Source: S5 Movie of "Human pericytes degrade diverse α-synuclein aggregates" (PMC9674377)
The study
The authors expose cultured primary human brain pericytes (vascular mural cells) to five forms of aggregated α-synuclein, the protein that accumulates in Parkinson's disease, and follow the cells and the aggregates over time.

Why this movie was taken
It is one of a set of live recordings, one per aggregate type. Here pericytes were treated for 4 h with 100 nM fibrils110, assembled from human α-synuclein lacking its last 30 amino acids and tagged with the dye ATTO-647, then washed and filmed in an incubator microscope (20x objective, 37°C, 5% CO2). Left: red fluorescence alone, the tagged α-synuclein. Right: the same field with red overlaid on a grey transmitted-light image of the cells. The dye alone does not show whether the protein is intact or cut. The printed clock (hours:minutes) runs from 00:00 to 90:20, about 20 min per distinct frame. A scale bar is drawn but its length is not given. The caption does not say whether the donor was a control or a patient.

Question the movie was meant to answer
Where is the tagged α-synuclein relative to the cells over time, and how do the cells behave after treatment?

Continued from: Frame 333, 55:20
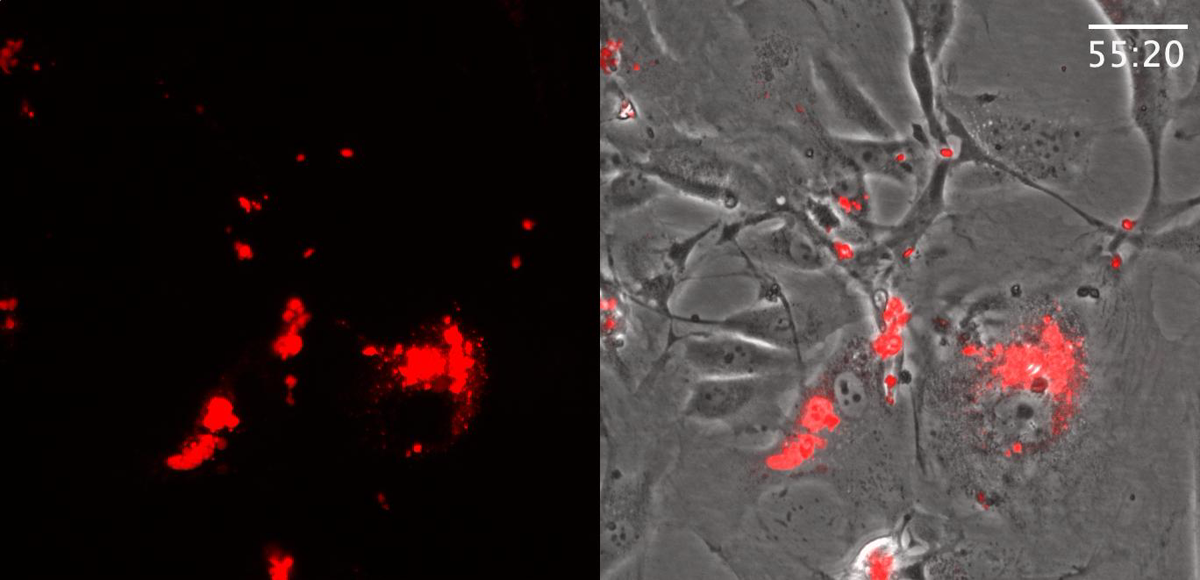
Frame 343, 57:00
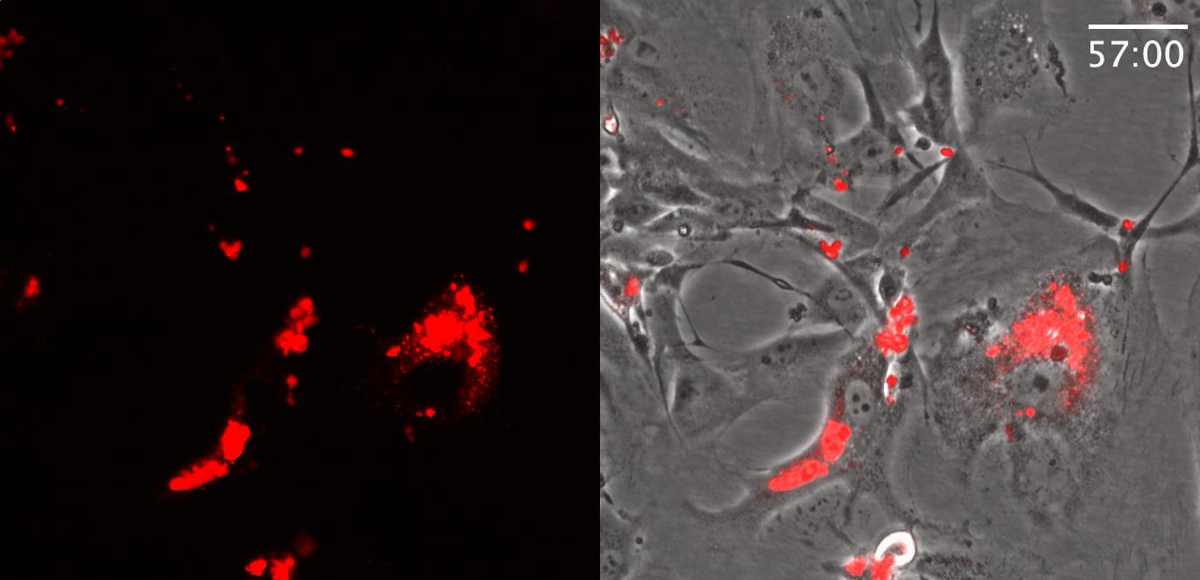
The pericytes are pulling on one another and on their attachments, and the second loaded cell's α-synuclein stores take on its changing shape. A smooth gap opens beside this cell by 57:00, and its upper store, still blunt at 56:40, lengthens along the new concave edge while the lower one narrows into a straight band. Cargo squeezed within a tense, retracting margin is the likely explanation, and further supports internal location.

The strand stretched between two fixed tagged spots lets go at one end between 56:10 and 56:30, then retracts. Both spots stay put, strengthening the idea that they adhere to the substrate.

The large pericyte draws its store toward one side of the nucleus, with the round, weakly tagged body at the store's inner edge and no sign of clearance. On the opposite side a small, dark, weakly tagged fragment comes closer to the nucleus. The neighbour's compartments stay discrete.

At the lower edge, the contracted pericyte has become a small refractile ring against tagged clumps. It carried a tagged spot as it contracted, although overlap with the clumps now hides how much signal is its own. It neither divides nor respreads, so a detaching or dying cell is more likely than mitosis.

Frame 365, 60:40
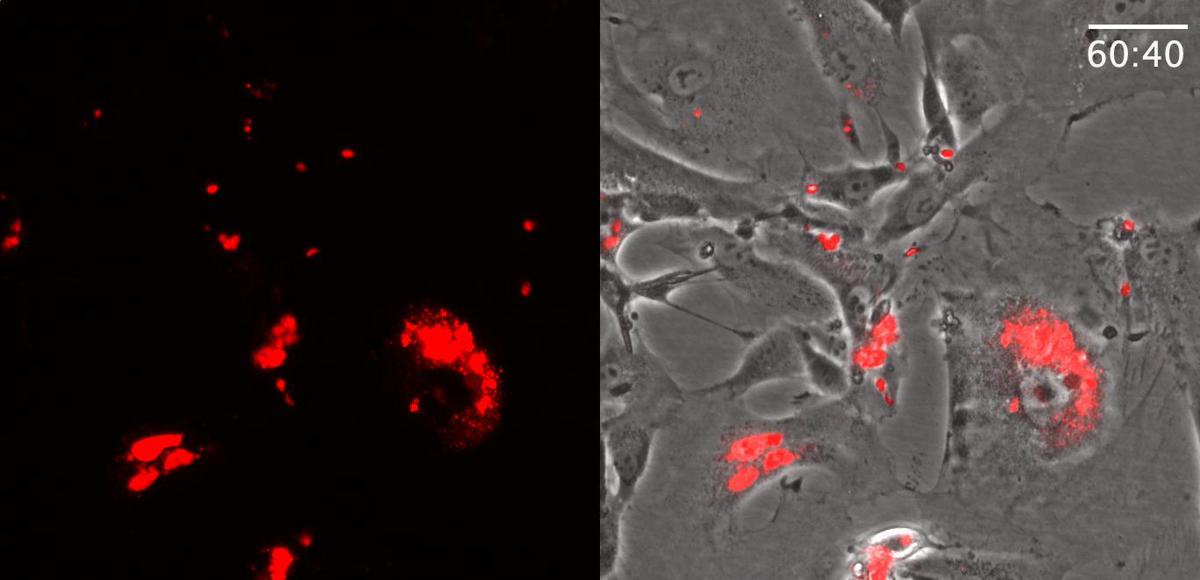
The second loaded pericyte is pulled into two ends, with its nucleus at one and its α-synuclein stores at the other. From 57:40 the lower band splits and its far end slides away. By 58:50 all three clumps lie away from the nucleus, joined to it by a narrow, faintly tagged strand along a smooth gap. The nucleus, with faint puncta around it, slides up against the neighbour's compartments, and the strand can no longer be seen after about 60:00. Tension stretching one cell is likely, because puncta accompany both ends and run along the strand; tearing, or two overlapping cells, is not excluded. By 60:40 the clumps regroup within flat cytoplasm with puncta around them, which fits internal cargo.

The large pericyte wraps its store into a crescent around one side of its nucleus, with puncta fanning from the far end and the weakly tagged body still alongside. The dark, weakly tagged fragment reaches the nuclear margin at 58:00–58:30 and joins tagged granules there. Inward transport by this cell is likely, whether the fragment was newly engulfed or already inside.

The neighbour's compartments stay discrete. An untagged pericyte contracts at 59:00 and shows two unequal lobes at 59:20 before spreading again, perhaps a division. The refractile body at the lower edge neither divides nor respreads.

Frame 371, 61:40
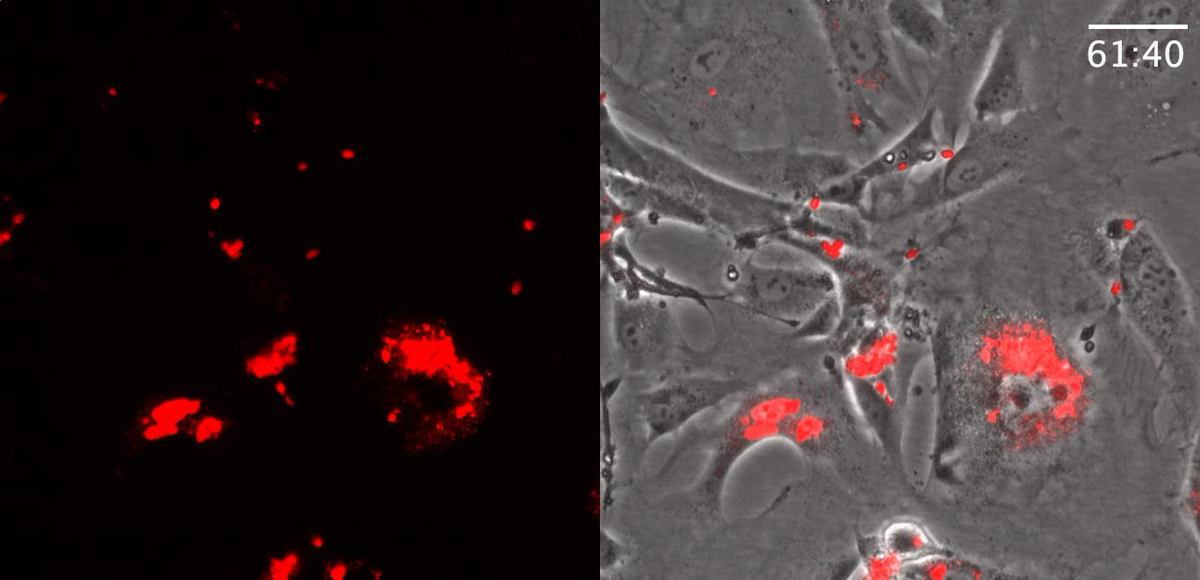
The second store group, now in flat cytoplasm beside a smooth gap, is repacked as the gap enlarges from a slit into a rounded oval by 61:40. Its lower clump closes on the upper one from about 61:20 while the third stays separate, so three stores become two groups. The margin probably retracts under tension and pushes large compartments together; contact is clear, membrane fusion is not. The faint puncta shift from the inner side toward the outer side, as expected of cargo in a deforming cell.

The nucleus that parted from these stores remains beside and just above the neighbour's compartments, with very faint puncta around it. Overlap makes it look like the compartments' owner, but its path from the stores argues against that.

The large pericyte carries nucleus, crescent and round, weakly tagged body together as it shifts toward these stores, with puncta still fanning at the far end and no evident loss.

The neighbour's compartments pack into an oblique group while the smaller ones below stay put. Beside an arriving pericyte, one tagged spot drifts with the cell edge while its partner holds still, so only the latter looks anchored. Signal entering at the lower edge is cells arriving, not uptake.

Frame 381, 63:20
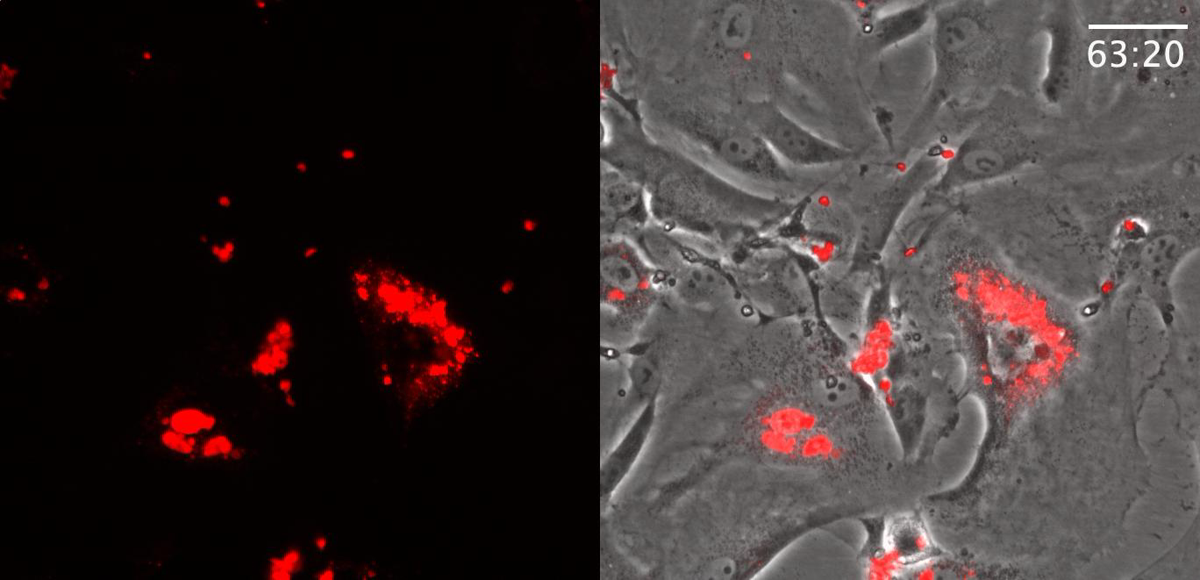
The second pericyte's nucleus returns to its α-synuclein stores, which shows that the cell had been stretched rather than torn. It slides out from behind the neighbour's compartments from 61:50 and lies beside the stores by 62:40, its dark nucleoli recognisable throughout. The oval gap closes over the same hour, and the joined clumps become distinct rounded stores by 62:30. Release of tension probably lets the cytoplasm draw back together. The clumps' earlier joining was reversible contact, without lasting fusion.

The large pericyte pulls its store into the shape of its own changing cytoplasm. The rounded crescent opens from about 62:10 into a long oblique band of separate granules, and the puncta fill a wedge with a straight inner side. By 63:20 a concave, bright margin and smooth gap lie just beyond it, so tension along a retracting edge probably helps reshape the store. Signal persists, with no sign of clearance.

The neighbour's compartments swing upright as its process narrows. Near the two tagged spots, an elongated pericyte retracts its tail from 62:50 while the upper spot stays put. The puncta at the top leave the field, which is not clearance.

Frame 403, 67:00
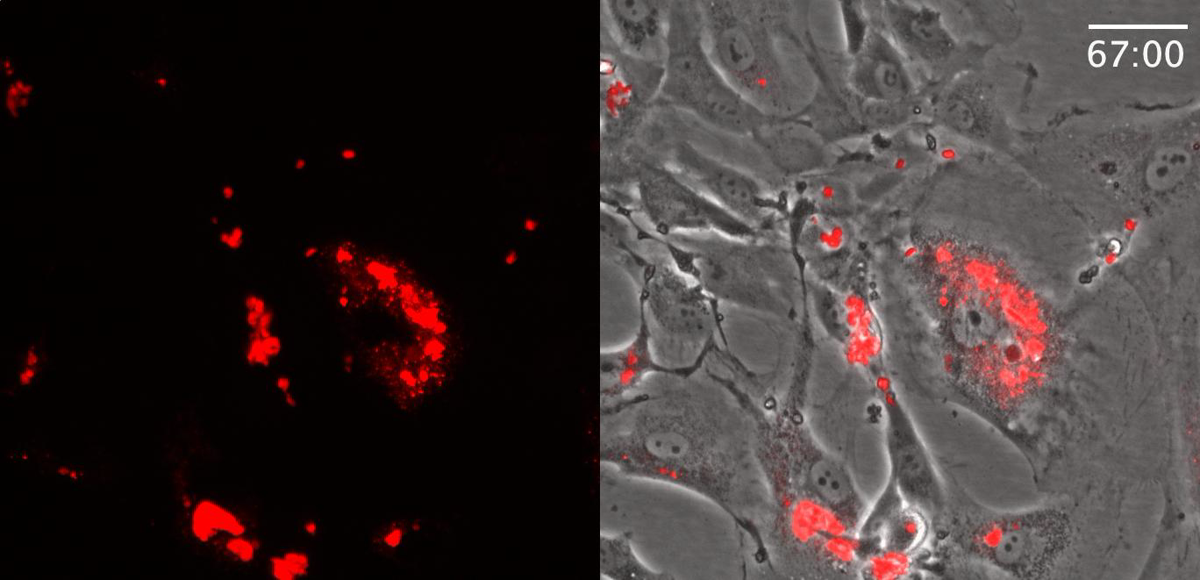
The second store group travels with its nucleus, as expected of cargo inside one crawling pericyte. The nucleus, with its dark nucleoli, lies beside the stores at 64:00–64:30 and follows them toward the lower edge, with faint puncta behind. The cargo thus sits ahead of the nucleus, perhaps because a lysosomal cluster lies on its leading side. The two larger stores touch by 65:10, form a horseshoe by 65:50 and look like one clump by 67:00. Because a similar joining reversed earlier, fusion remains unproven.

The large pericyte rounds its wedge-shaped store into an arc around the nucleus by 64:30, with puncta filling in at the lower end. The arc loosens into separate granules by 67:00, so strong signal is again redistributed, not cleared. The round, weakly tagged body stays on the arc's inner side.

An untagged pericyte at the top thickens at 65:30–65:50, cleaves into two equal spheres at 66:00 and has flattened by 66:20. The population is still dividing almost three days after exposure.

The neighbour's compartments swing upright from 65:50, with a nucleus now visible beside them; it may be their owner's. An arriving pericyte at the lower edge also carries a juxtanuclear clump.

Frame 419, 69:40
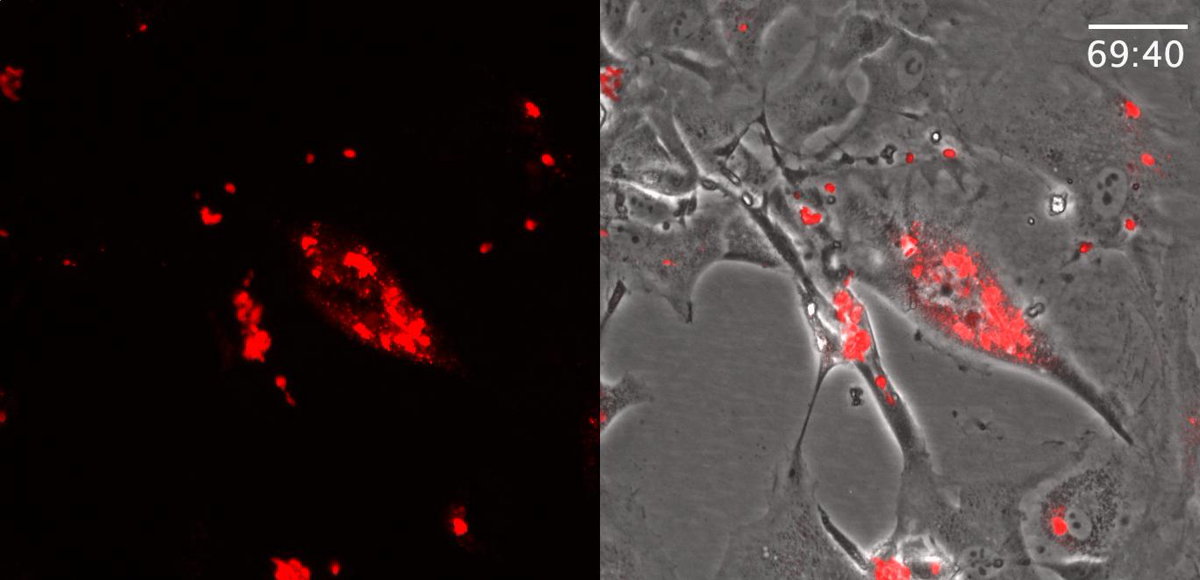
The large pericyte changes from a spread cell into a tapered spindle, and its α-synuclein store is remodelled with it. The lower gap enlarges against its margin by 68:20. By 69:40 the broad arc is a narrow oblique store flanking the nucleus, while the long tail contains little signal. Lateral retraction under tension probably squeezes the compartments together, while tethering around the nucleus keeps most out of the tail. Signal stays strong, so clearance is not evident; the weakly tagged body becomes hard to follow in the crowding. At the cell's other end, cytoplasm and granules come to lie around a small tagged spot from about 67:10, yet the spot does not move. It is probably stuck to the substrate, so lying within a cell's outline does not prove uptake.

The spindle spanning the gap snaps between 67:30 and 67:50. Its nucleated part recoils to the lower edge as a dark, rounded body, while the upper end rounds up around the neighbour's smaller compartments and then re-extends to 69:40. The compartments barely move, which strengthens the case for tethering, perhaps at an adhesion.

At the lower edge, the arriving pericyte's clump travels with its nucleus, supporting internal cargo. The second store group leaves the field by 68:50, and tagged material enters from the side; neither reports clearance or uptake.

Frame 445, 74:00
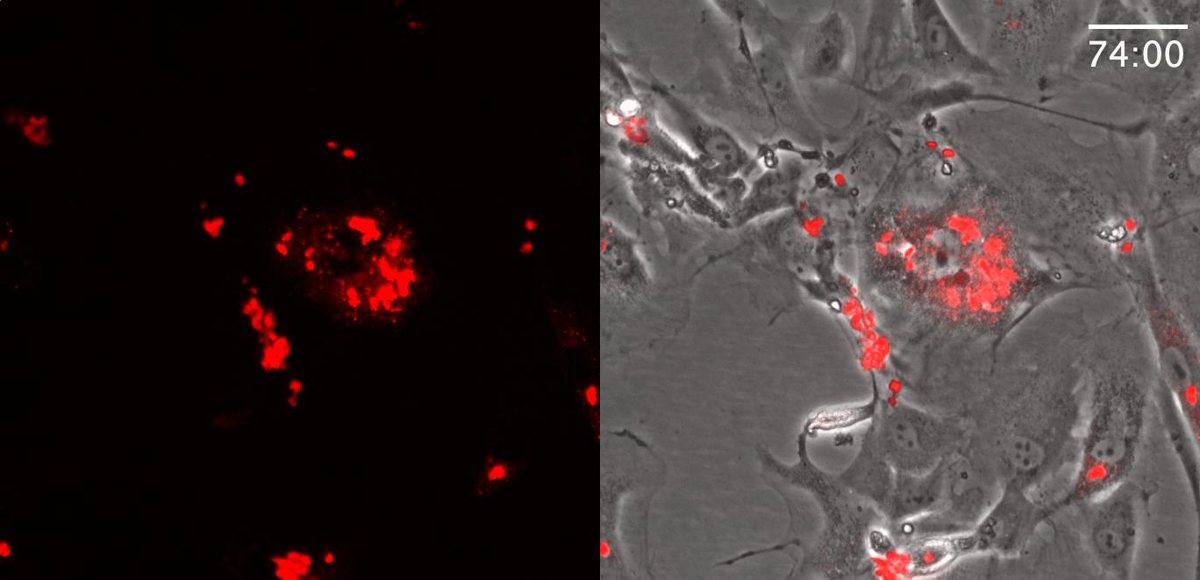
The large pericyte respreads, reversing its spindle shape, and its α-synuclein store opens with it. The tail thins and shortens by 71:10; the cell body then rounds up in outline while staying flat. By 74:00 the oblique band is an arc of separate clumps on one side of the nucleus, ringed by fine puncta. Relaxed lateral tension probably lets the lysosomes spread while perinuclear tethering holds the largest ones. The weakly tagged body is again discernible inside the arc, so it was obscured by crowding, not lost. Strong signal argues against clearance. The anchored spot now within the cell's outline still holds its place as the granules shift around it.

Beside the neighbour's still discrete compartments, a strand between two gaps thickens into a refractile swelling at 71:50–72:30, then shortens and separates from the gap margin while thin strands still tether it. It carries weak, even tagged signal, several times that of equally bright rounded dividing cells, so retained cargo or the autofluorescence of a dying fragment is more likely than scattered light.

Between 71:50 and 72:30 the strand joining two tagged spots disappears. The mobile spot, attached to a small refractile fragment that changes shape, moves toward its anchored partner, probably pulled by retraction. The lower pericyte's clump stays beside its nucleus as that cell elongates.

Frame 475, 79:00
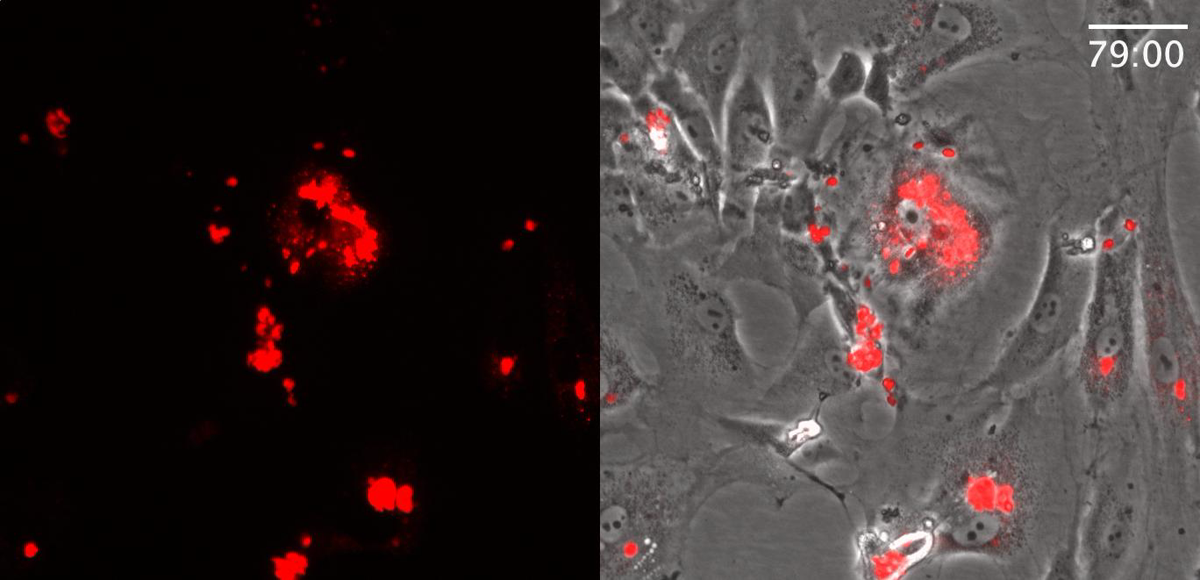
The large pericyte contracts its outline again and packs its α-synuclein with it. A tapering process that may be its own, still present at 76:30, is gone by 78:00, and the cell looks rounder by 79:00. Its separate clumps meanwhile join into a dense crescent hugging one side of the nucleus. Loss of outward pull plus dynein-driven clustering is probable. Puncta thin out on the opposite side, where a few compartments stay separate. One of these is the anchored spot, which keeps its place as the nucleus moves past it, so it is probably under the cell rather than in its lysosomes. Strong signal again argues for redistribution, not clearance.

A heavily loaded pericyte crawls in from the lower edge at about 76:30 with two large clumps ahead of its nucleus and puncta around them. It may be the second store group returning, which cannot be confirmed. The clumps rotate together but keep their place by the nucleus, while material at the edge stays behind, favouring internal cargo.

The strand's refractile swelling condenses into a compact body by 74:50 and stays refractile, still tied by a thin strand to the lower edge, so a cell fragment or dying cell now seems likelier than simple recoil. Around it, pericytes move into the large gap. The neighbour's compartments swing upright over their fixed companions.

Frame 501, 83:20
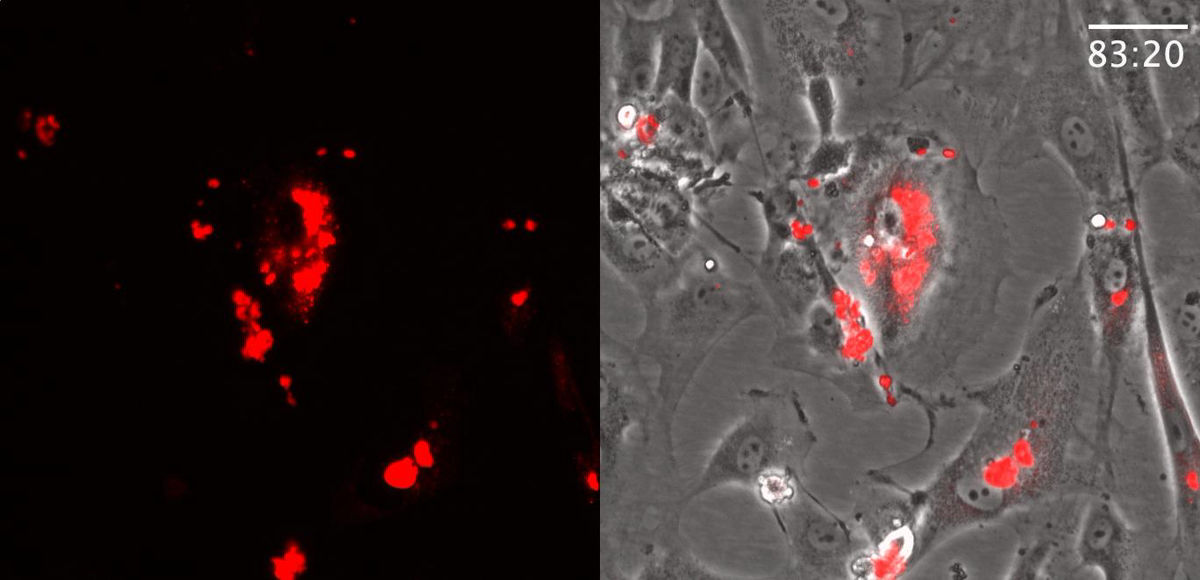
The large pericyte stretches from a rounded outline into an upright oval, and its α-synuclein store follows. The crescent straightens into a band beside the nucleus by 80:30, then loosens by 83:20 into a dense upper clump and a lower group with smaller compartments between. Puncta still fan from the lower end. Cytoskeletal tension probably reshapes a lysosomal cluster that stays tethered near the nucleus; strong signal again means redistribution, not clearance.

The heavily loaded lower pericyte elongates obliquely, and its two clumps swing from side by side to lie along the new axis, with small puncta strung beyond them. They remain two distinct bodies next to the nucleus, so long contact has not merged them.

The weakly tagged refractile body becomes a rounded, scalloped rosette by 82:40–83:20, probably a blebbing, dying cell or fragment. A second refractile body at the lower edge, a contracted cell that carried a tagged spot, still has not respread. At upper left, a patch of granular, tangled cells becomes denser from about 80:30 beside a ring-shaped tagged clump and an untagged bright sphere; stress or death is possible. Most cells in the patch show little tagged cargo, so a link to α-synuclein load is not evident.

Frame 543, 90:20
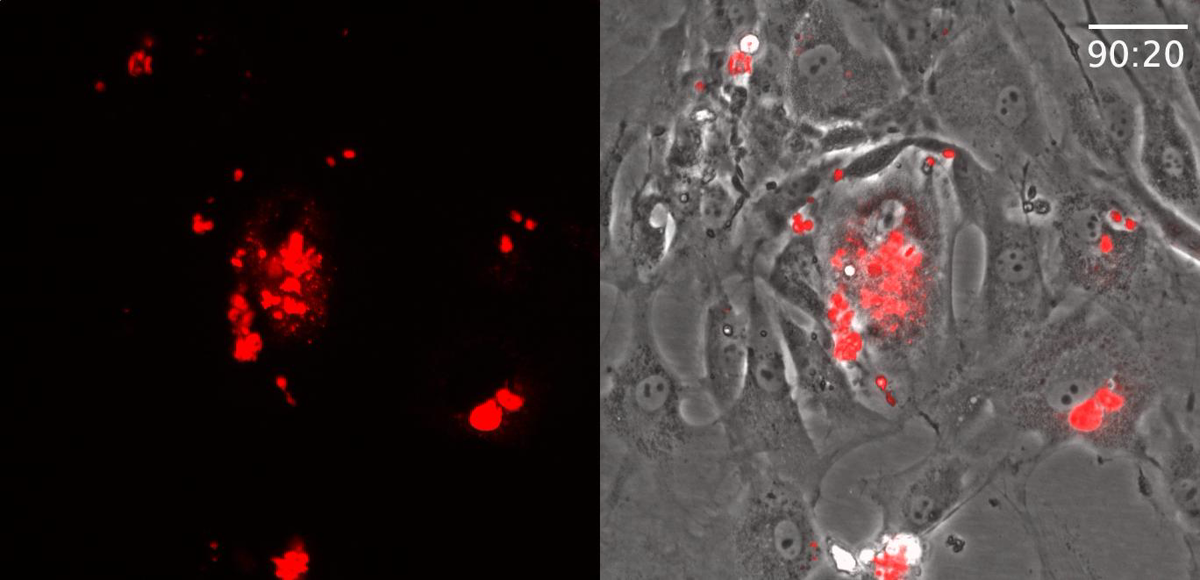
The large pericyte ends the recording by dispersing its α-synuclein store again. From about 88:00 the dense upper clump breaks into granules, and by 90:20 separate compartments and many fine puncta occupy the cytoplasm on one side of the nucleus, around the weakly tagged body. Renewed outward lysosome transport and vesicle fission are probable. Signal remains strong after 90 h, so long retention is clear, while degradation cannot be judged.

The heavily loaded lower pericyte migrates with both clumps beside its nucleus; they swing around each other without merging. The neighbour's compartments press close to the large store yet stay distinct, while their smaller companions hold still.

An untagged spindle rounds at 85:20 and has two lobes and a central constriction at 85:40, probably cytokinesis; by 86:00 the pair has flattened into one slender outline and cannot be followed as two daughters. The weakly tagged refractile rosette shifts toward the lower edge and collapses, supporting death. The upper-left mass fragments into refractile debris as a ring-shaped clump moves with a bright sphere there, so I cannot exclude a link to cargo. Pericytes elsewhere remain spread and fill much of the gap.

